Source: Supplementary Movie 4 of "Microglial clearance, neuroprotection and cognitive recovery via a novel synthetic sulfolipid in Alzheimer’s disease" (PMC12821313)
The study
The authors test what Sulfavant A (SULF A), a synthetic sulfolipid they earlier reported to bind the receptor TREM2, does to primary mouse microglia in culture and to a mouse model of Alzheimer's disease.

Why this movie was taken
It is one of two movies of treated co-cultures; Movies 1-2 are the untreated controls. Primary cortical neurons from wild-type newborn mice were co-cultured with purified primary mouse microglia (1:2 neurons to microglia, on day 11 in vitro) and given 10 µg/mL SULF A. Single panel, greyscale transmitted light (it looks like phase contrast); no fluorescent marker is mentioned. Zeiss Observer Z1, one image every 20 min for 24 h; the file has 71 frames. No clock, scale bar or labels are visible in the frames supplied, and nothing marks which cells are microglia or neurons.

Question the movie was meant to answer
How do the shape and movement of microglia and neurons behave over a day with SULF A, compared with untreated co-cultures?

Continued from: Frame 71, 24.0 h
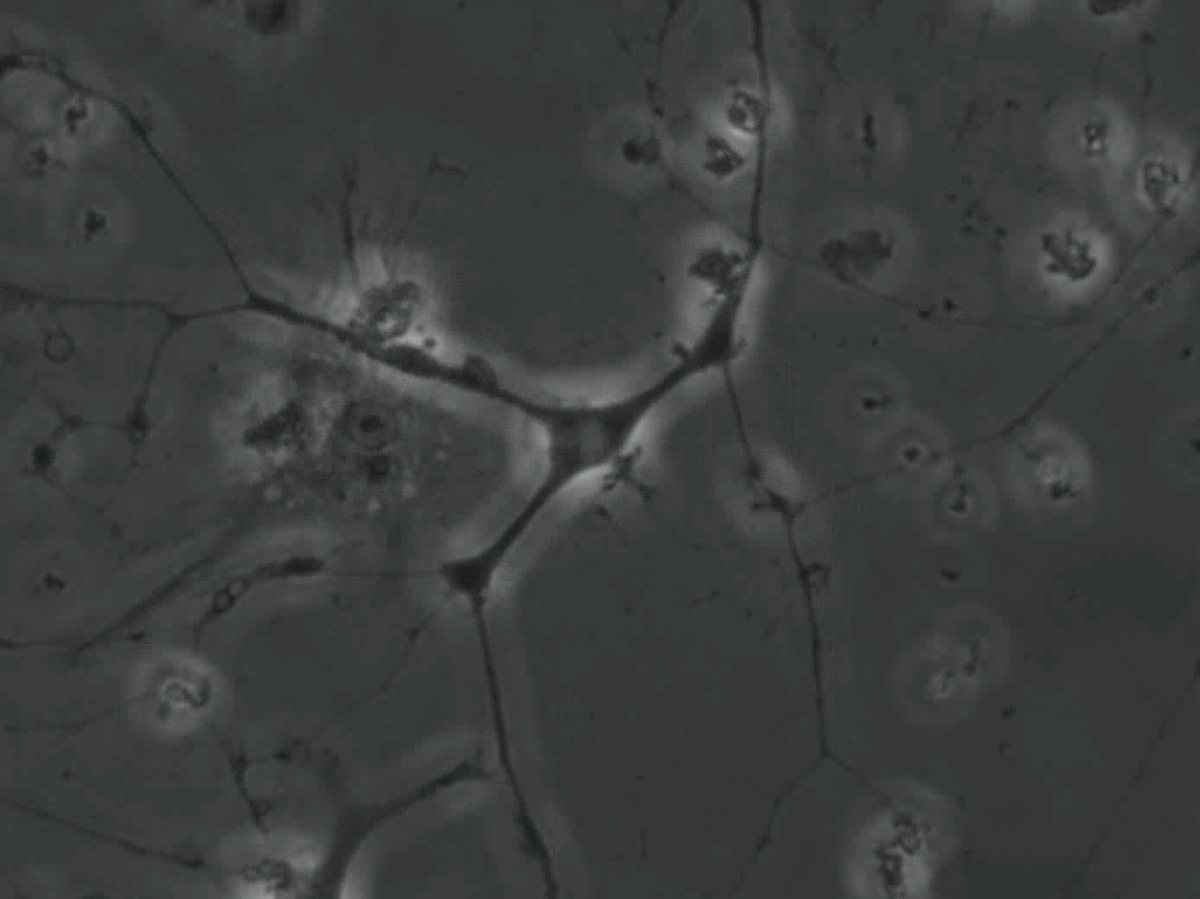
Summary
This co-culture pairs a neuron held in shape by its cytoskeleton and network tension with crawling phagocytes, probably microglia, that touch neurites without breaking them and collect debris around them. One large vacuolated cell presses against a neurite by 1.0 h and again by 5.1 h. It rounds up by 8.6 h, crosses between about 13.7 and 19.2 h while a granular, haloed mass parts from it, then flattens on the far side. It draws in one haloed body at 14.1 to 14.7 h and another by 23.0 h. A second collector reaches a chain of three long-still bodies at 11.3 h, touches the descending neurite at 12.0 h and has carried the chain away by about 13.4 h. A spindle comes close to that neurite at 19.2 h. A granular cell, perhaps its owner, handles another clump from 19.9 h, visits the neurite at 22.3 to 24.0 h and drags the clump off. Actin-driven protrusion and actomyosin contraction would explain these cycles. The soma and main branches stay continuous while junctions shift and some fine neurites vanish.

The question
The movie answers partly. With SULF A, a few large, probably microglial cells are highly mobile, switching between compact, elongated and flat forms (5.5, 12.0, 19.2 and 24.0 h). They contact neurites repeatedly without breaking them and remove or gather small haloed bodies that otherwise hardly move. The neuron keeps its soma and main branches from 0.0 to 24.0 h, but its network is remodelled. The two untreated movies also show large, flat or vacuolated cells moving near neurons, surviving somas and shifting branches, so none of these traits alone marks SULF A. Both treated fields hold many more loose bodies than both untreated ones, and the other treated field has several compact, granular, mobile cells, but two fields per condition cannot tie this to the compound. Debris removal cannot be compared fairly when the controls offer so little debris. Cell identities rest on shape, 20-minute gaps hide steps, and neither TREM2 activity nor digestion is visible.

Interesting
The right-hand branch between soma and junction loses about 30% of its length between 0.0 and 24.0 h, most of it after 13.4 h, while the process above straightens. This could be active neurite contraction or retensioning as distant adhesions change. I am confident of the shortening, not the cause. Laser-cutting a neurite and watching recoil, with and without blebbistatin, would test it.

Three separate deposits lie motionless for about 10, 19 and 21 h, and each moves only when a large cell is beside or near it. I am fairly confident that they are inert material being collected, less so that they are engulfed. They could be dead cells or debris; sulfavants form colloidal particles in water, but of only about 50 to 170 nm [PMC7551793], so they would have to clump greatly to look like this. A membrane dye, a pH-sensitive cargo label, a death marker and a cell-free well with SULF A would decide.

The large cell has prominent pale vacuoles at 12.0 h but few once flat at 19.2 h. It may be a foamy microglia processing lipid, or its vacuoles may simply spread thinner; a flat astrocyte is possible. Similar vacuolated cells in an untreated culture mean the vacuoles need not come from SULF A. My confidence is low. IBA1, GFAP, BODIPY and LAMP1 labelling, plus TREM2-deficient microglia, would help.

